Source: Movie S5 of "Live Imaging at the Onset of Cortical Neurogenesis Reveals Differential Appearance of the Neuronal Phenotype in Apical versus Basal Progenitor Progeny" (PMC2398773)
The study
The authors film slice cultures of embryonic mouse dorsal telencephalon by two-photon microscopy, following progenitors that divide at the apical or basal side of the ventricular zone and the neurons they produce.

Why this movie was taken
It belongs to a supplementary description of young neurons. The slice (500 µm thick) is from an E10.5 Tis21-nucGFP/Tubb3-mGFP double transgenic embryo. One colour, GFP, shown in white: nuclear GFP marks neurogenic progenitors and can persist in newborn neurons; membrane GFP marks neurons, labelling plasma membrane and Golgi complex. The followed cell is a neuron with membrane GFP and no remaining nuclear GFP. Single panel, maximum projection of selected planes 2.7 µm apart, one stack every 10 min. In the matching figure the ventricular (apical) surface is down and the pial (basal) surface up. A yellow triangle and a red arrowhead are drawn on the frames; the caption does not explain them. No clock or scale bar is printed.

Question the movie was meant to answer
How do the neuron's shape, its internal bright GFP signal and its cell body position change over time, if at all?

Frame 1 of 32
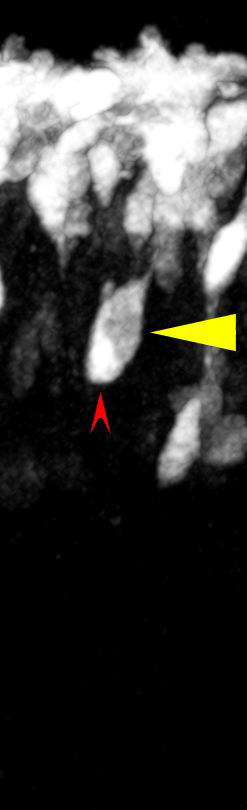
This slice holds the early cortical wall at the onset of neurogenesis. Progenitors span or divide within the ventricular zone, and their neuronal daughters move basally to settle under the pia as the first neuronal layer, the preplate. Tubb3-driven membrane GFP reports that a cell has taken on neuronal identity, and it also labels the Golgi. In other migrating neurons, the Golgi and centrosome often lie ahead of the nucleus, on the side of the leading process, so Golgi position can hint at polarity. The movie can test whether a young neuron keeps one axis or reorganises it before and during movement of its cell body.

At the start, many Tubb3-positive neurons are already packed beneath the pia, while the followed neuron still lies apical to them, with a few other labelled cells deeper or beside it. Its soma is elongated and tilted, tapering basally into a short, thin process, with a smaller bump on its other basal shoulder. No apical process is visible. GFP is concentrated at its apical end, next to the arrowhead, and the dimmer area basal to it is probably the nucleus. That bright pool is probably Golgi, perhaps with overlapping membrane, which would put the Golgi opposite the pia-directed process. One frame cannot show whether the cell is migrating.

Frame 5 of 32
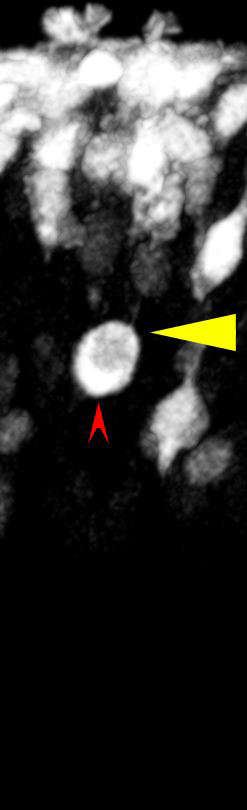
The neuron is reshaping its soma and falling back from the pia. Over about 40 minutes the tilted spindle shortens by roughly a quarter and becomes almost spherical, mostly because its basal end draws back while its apical end sinks only slightly. The basal taper narrows to a faint thread, still visible now, so the cell has thinned this process rather than clearly lost it. The bump on the other shoulder separates into a small bead that stays behind as the soma retreats, either a fragment of the neuron drawn out thin or a piece of another cell. A tiny apical spike appears at frame 4 and is gone by frame 5, suggesting brief probing on that side.

The soma's centre ends about a third of its starting length farther from the preplate. The deeper neighbour does not share this retreat, but a faint cell beside that neighbour also shifts apically, so local tissue movement cannot be excluded.

The probable Golgi pool stays apical and now forms a thick crescent beneath a rounder, dimmer nuclear region. The persisting nuclear outline argues against mitotic rounding. More likely, actomyosin tension and weaker adhesion are withdrawing the old process, though a cell turning end-on in the projection could exaggerate the roundness. The neighbour keeps its basal process and shows an apical taper, so the rounding is not shared by every neuron in the slice.

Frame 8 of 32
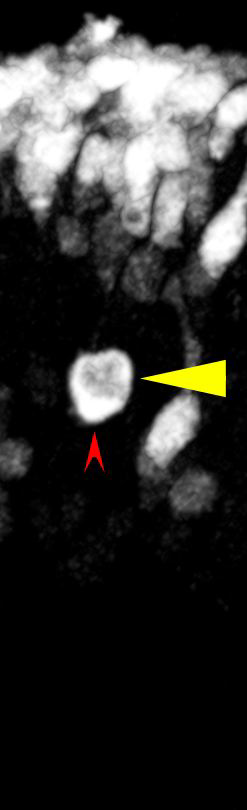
The neuron has withdrawn its main basal process and become almost apolar in outline, while its interior stays polarised. The basal thread shortens to a small pointed stub on the shoulder at frame 6 and is gone by frame 7. Basal attachment may not be lost entirely: a very faint, beaded trail reaches the other part of the basal face, in line with the bead left behind earlier, and its foot is still next to the sinking soma at frame 8. It could be a drawn-out remnant process or another cell's membrane. By frame 8 the basal face is notched and the apical end narrows slightly, so the cortex is still remodelling, probably through local actomyosin contraction. No lasting apical process has formed.

The probable Golgi stays packed at that narrowing apical end, with the dim nuclear region basal to it. Outline polarity can therefore fade without the Golgi relocating; whether the Golgi predicts where a new process emerges remains open.

The soma lies farther from the pia, but faint cells at similar or deeper levels shift apically by a similar amount, so tissue displacement explains this better than migration. The deeper neighbour loses its apical taper yet keeps its basal process, showing that these young neurons remodel independently.

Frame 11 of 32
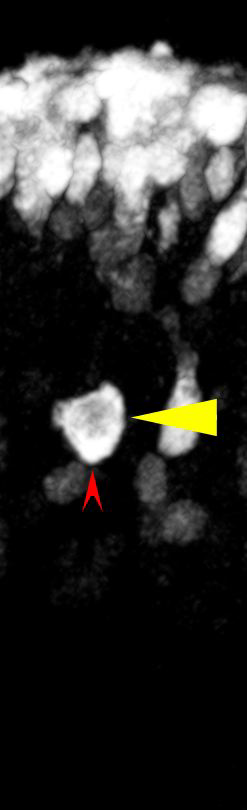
The neuron is leaving its apolar phase and probing for a new shape, while its internal polarity holds. At frame 9 the soma is smooth and egg-shaped. A small basal projection appears at frame 10, at the foot of the faint beaded trail that still reaches the basal face, which makes a thin remnant process more likely than a chance overlap. By frame 11 the soma is angular, with a blunt lateral bump and, away from the trail, a basal horn on the opposite shoulder. These probably reflect local actin-driven protrusion, but none has become a stable process. The probable Golgi stays packed at the tapering apical end, so the new protrusions arise on other sides.

The soma lies still deeper. Earlier I favoured tissue displacement, but that is now less certain: the faint deep cells also shift apically, yet they may be progenitors moving their nuclei, and one also slides sideways. The deeper neighbour does the opposite: its soma advances basally as the base of its process widens, suggesting somal translocation. Simple whole-slice drift therefore cannot explain everything.

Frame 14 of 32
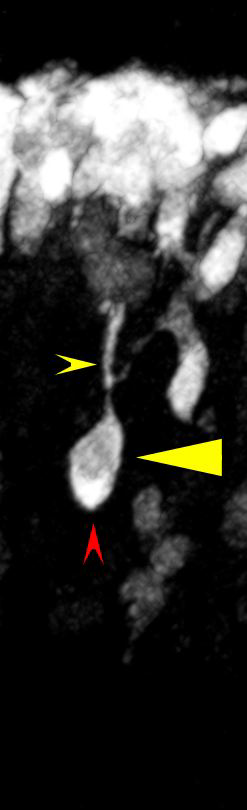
The neuron has rebuilt a pia-directed process, ending its apolar phase. The lateral bump is lost, while the basal horn I had counted as transient sharpens at frame 12. By frame 13 a broad, dim swelling joins that side through a narrow neck, and by frame 14 a slender process with a small side twig extends about one soma length toward the preplate. The swelling was probably a growth-cone-like expansion that stretched into the process as actin protrusion and microtubule entry advanced, although a 10-minute gap cannot exclude an overlapping cell. As the process forms, the soma becomes teardrop-shaped.

The probable Golgi remains a compact apical cap throughout, so the process emerged opposite it: in this cell, Golgi position did not predict the outgrowth site.

The soma still has not advanced. It moves apically farther than the slightly sinking pial edge, so drift explains only part of this. Meanwhile the neighbour's soma continues basally and its process branches.

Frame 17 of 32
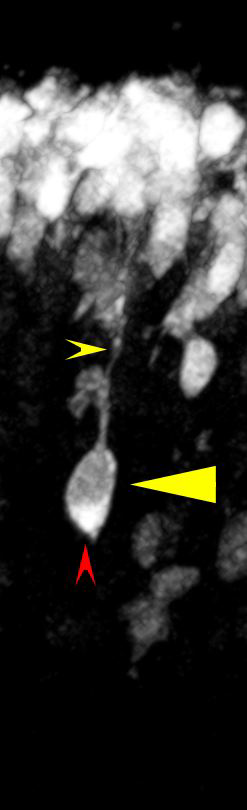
The neuron is extending its new basal process into the preplate, so this outgrowth is no longer brief probing. The earlier side twig is gone by frame 15. The shaft then lengthens and thins, and by frame 17 a faint strand can be followed among the preplate cells, although overlap hides its true tip. Microtubules have probably stabilised the shaft while actin keeps its surface exploratory: a dim, lobed expansion appears beside it at frame 17, either a new branch or a piece of an overlapping cell.

The probable Golgi still forms the apical cap, above a tip that is becoming pointed. A small bright streak also appears at the basal shoulder beside the process base in frame 17. It could be Golgi or folded membrane starting to gather there, but one frame cannot establish relocation.

The soma sinks about as far as the faint deep cells and has not followed its process. The neighbour's soma shortens and rounds as its link to its basal process narrows, so its advance has slowed.

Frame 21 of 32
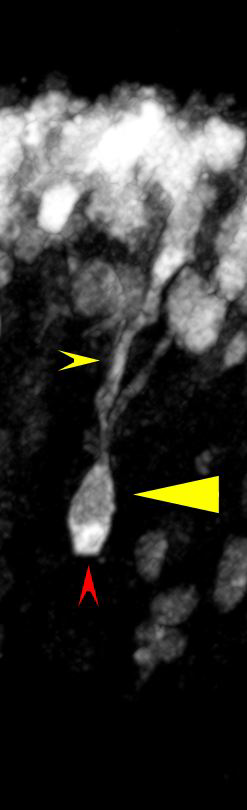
The neuron keeps its basal process in the preplate while its soma stays put, and a second cell's process grows in beside it. The lobed expansion leaves the shaft by frame 18. At that frame a short, blunt strand lies beside the neighbour; by frame 19 it runs from the neighbour's underside to this neuron's shaft, and by frame 21 the two look like a fork. The strand seems to have lengthened from the neighbour's side by more than half a soma length in ten minutes, through space the neighbour's soma had not occupied. It is therefore more likely a newly growing, apically directed process of the neighbour than a branch of this neuron or a tail left by migration; in other slices from this study, neurons near the pia also send processes toward the ventricle. Contact between the two is possible but not resolved. The followed neuron's shaft swells near the soma at frame 19 and looks thicker farther out by frame 21, perhaps as membrane and cytoskeleton enter it, although a preplate cell's descending extension may add to this.

The soma narrows, and its apical end sharpens briefly at frame 20 before becoming blunt. The probable Golgi remains apical; the basal-shoulder streak did not develop into a second pool, weakening the idea of relocation. The soma sinks about as much as the pial edge, so drift now largely accounts for its movement.

The neighbour's apparent slowing was only a pause: it jumps basally at frame 18, then rounds up, consistent with saltatory somal translocation.

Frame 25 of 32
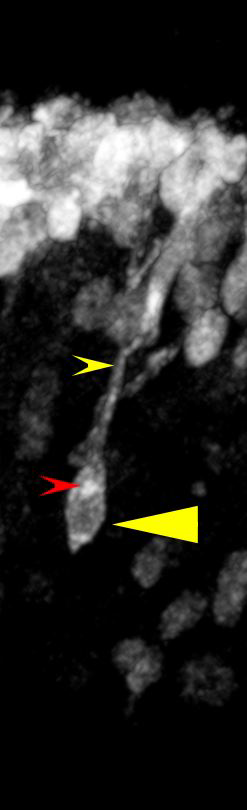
The neuron is reversing its internal polarity: its probable Golgi moves from the apical end to the base of the pia-directed process. The pool stays compact and apical through frame 23, sits mid-soma beside a dim, probably nuclear region at frame 24, and lies basal to that region by frame 25. The soma and process keep their orientation, so the cell has not simply turned over. A small apical bright spot remains, either residual Golgi or folded membrane. The pool probably slid past the nucleus, with dynein-driven transport along microtubules and perhaps the centrosome moving too, although neither is labelled.

In this cell, Golgi alignment therefore follows process formation. Later cortical neurons likewise turn Golgi and centrosome toward the pia as they leave the multipolar stage and start radial migration [PMC4231986]. The process base ruffles at frame 23 and is broader by frame 25. The soma's long sinking also ends after frame 22: its rear edges basally while the tissue still drifts apically, a gain of about a quarter of a soma length by frame 25. A slow advance may thus begin around the time the pool moves, although shape change contributes.

The neighbour's strand separates more clearly from this neuron's shaft by frame 25, which supports two cells lying side by side.

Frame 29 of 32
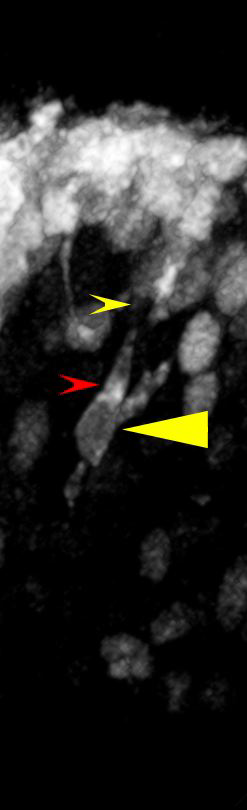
The neuron has now begun fast somal translocation, within about 20 minutes of its probable Golgi reaching the pial side of the nucleus. The soma edges forward only slightly at frame 26, then advances basally by roughly one soma length between frames 26 and 29, fastest from frame 27 to 28, while the pial edge and deeper cells stay nearly in place. Tissue drift therefore cannot explain this movement.

The probable Golgi advances with the soma and keeps its place ahead of the dim nuclear region. At frame 27 the cytoplasm basal to the nucleus is broad, resembling the swelling of the proximal leading process that precedes somal translocation in other neurons [PMC7490296]. By frame 29 the pool extends into the thickened process base as the visible shaft shortens. The nucleus is probably being drawn along microtubules by dynein, with actomyosin contraction helping from behind; neither is labelled. The apical end forms a brief spike at frame 27. A beaded strand lies just behind the soma at frames 28 and 29, either a trailing process or the far end of the neighbour's strand passing beneath the soma.

The neighbour's strand keeps its place as the soma slides alongside it.

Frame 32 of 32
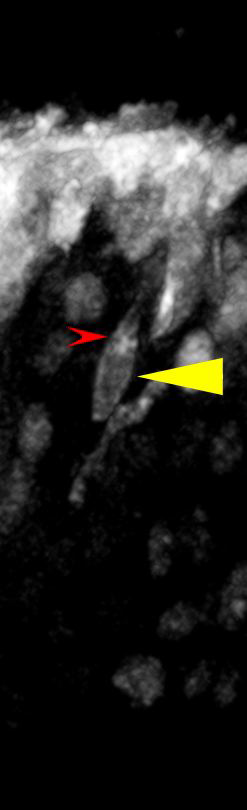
The neuron keeps translocating toward the preplate, but its rear is slowing. The rear advances by roughly half a soma length in total, with smaller steps each frame, while the pial edge and deep cells barely shift. The probable Golgi does not slow with it: it moves basally by nearly equal steps in all three intervals, staying ahead of the dim nuclear region but looking dimmer and looser at the end. The distance between pool and rear therefore widens by frame 32. At this sampling no alternation between pool and nucleus is resolved, so the two-stroke sequence described in other migrating neurons [PMC4289176] is neither shown nor excluded; a pull from the front remains plausible, though neither centrosome nor motors are labelled. The soma becomes a slim spindle with a blunt rear, and its basal process fades into the preplate.

The soma leaves the beaded strand behind, and the strand now runs without a clear break to the underside of the neighbour. It is therefore the neighbour's apically directed process, not this neuron's trailing process.

Overall, this neuron rounded up, regrew a pia-directed process opposite its probable Golgi, reoriented that pool, and only then translocated quickly. It has not yet settled in the preplate.

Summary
At the onset of neurogenesis, new neurons leave the ventricular zone and settle beneath the pia. This Tubb3-mGFP neuron largely separates process growth, internal polarity and soma movement in time. At 0 min it is a tilted spindle with a thin basal process and its probable Golgi at the apical end. It rounds up by 40 min and has lost that process by 60–70 min, apart from a very faint basal trail that may be a remnant, though the Golgi pool stays apical. After brief protrusions at 90–100 min, it builds a new basal process from 110–130 min, which can be followed into the preplate by 160 min. The soma meanwhile sinks until about 210 min, at least partly through tissue drift. Between 220 and 240 min the pool moves past the dim, probably nuclear region to the process base, while the soma starts to edge basally. The soma then advances by about one length from 250 to 280 min and more slowly until 310 min, without yet settling. Microtubule-based pulling and actomyosin contraction probably drive this advance, but neither is labelled.

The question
All three features change, in a clear order. Shape goes from spindle to nearly spherical (frames 1–8), to a teardrop with a long basal process (frames 12–17), to a slim spindle (frames 29–32). The bright internal pool stays apical through frame 23, is mid-soma at frame 24 and basal by frame 25, then stays ahead of the nuclear region. The soma moves apically until frame 22, gains only about a quarter of a soma length on the tissue by frame 25, then translocates quickly in frames 26–29 and more slowly to frame 32. The movie answers clearly for this cell's shape, pool position and late advance. It answers only partly for the early apical sinking, where drift is confounded, and for Golgi identity, which rests on the membrane-GFP signal. One cell cannot establish a rule.

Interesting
First, the process emerges opposite the probable Golgi, which reorients about 100 minutes later and shortly before fast translocation. Golgi position may license soma movement rather than choose the outgrowth site. I am confident of the order of process, pool and fast translocation, not the causality; a small basal shift of the soma around the time the pool moves is too slight to order against it. Label Golgi, centrosome and nucleus in many neurons, then block reorientation with acute dynein inhibition.

Second, the neuron withdraws its visible basal process while keeping its internal axis. It may be discarding inherited attachments before repolarising. Confidence is moderate, because a faint, beaded trail stays at its basal face through the rounded phase and could be a very thin retained process. The new process emerges from the opposite shoulder, so it is probably not a simple regrowth of that trail. Sparse bright membrane labelling would trace it, and mild ROCK or myosin inhibition would test whether contraction drives rounding.

Third, a neighbour advances in jumps while this soma remains stalled, then appears to extend an apically directed process, along which this neuron later slides. Migration timing may be cell-intrinsic, and the strand could offer a substrate. Timing asynchrony is clear; guidance is speculative. Two-colour mosaic labelling and laser cutting of the strand would test contact and dependence.

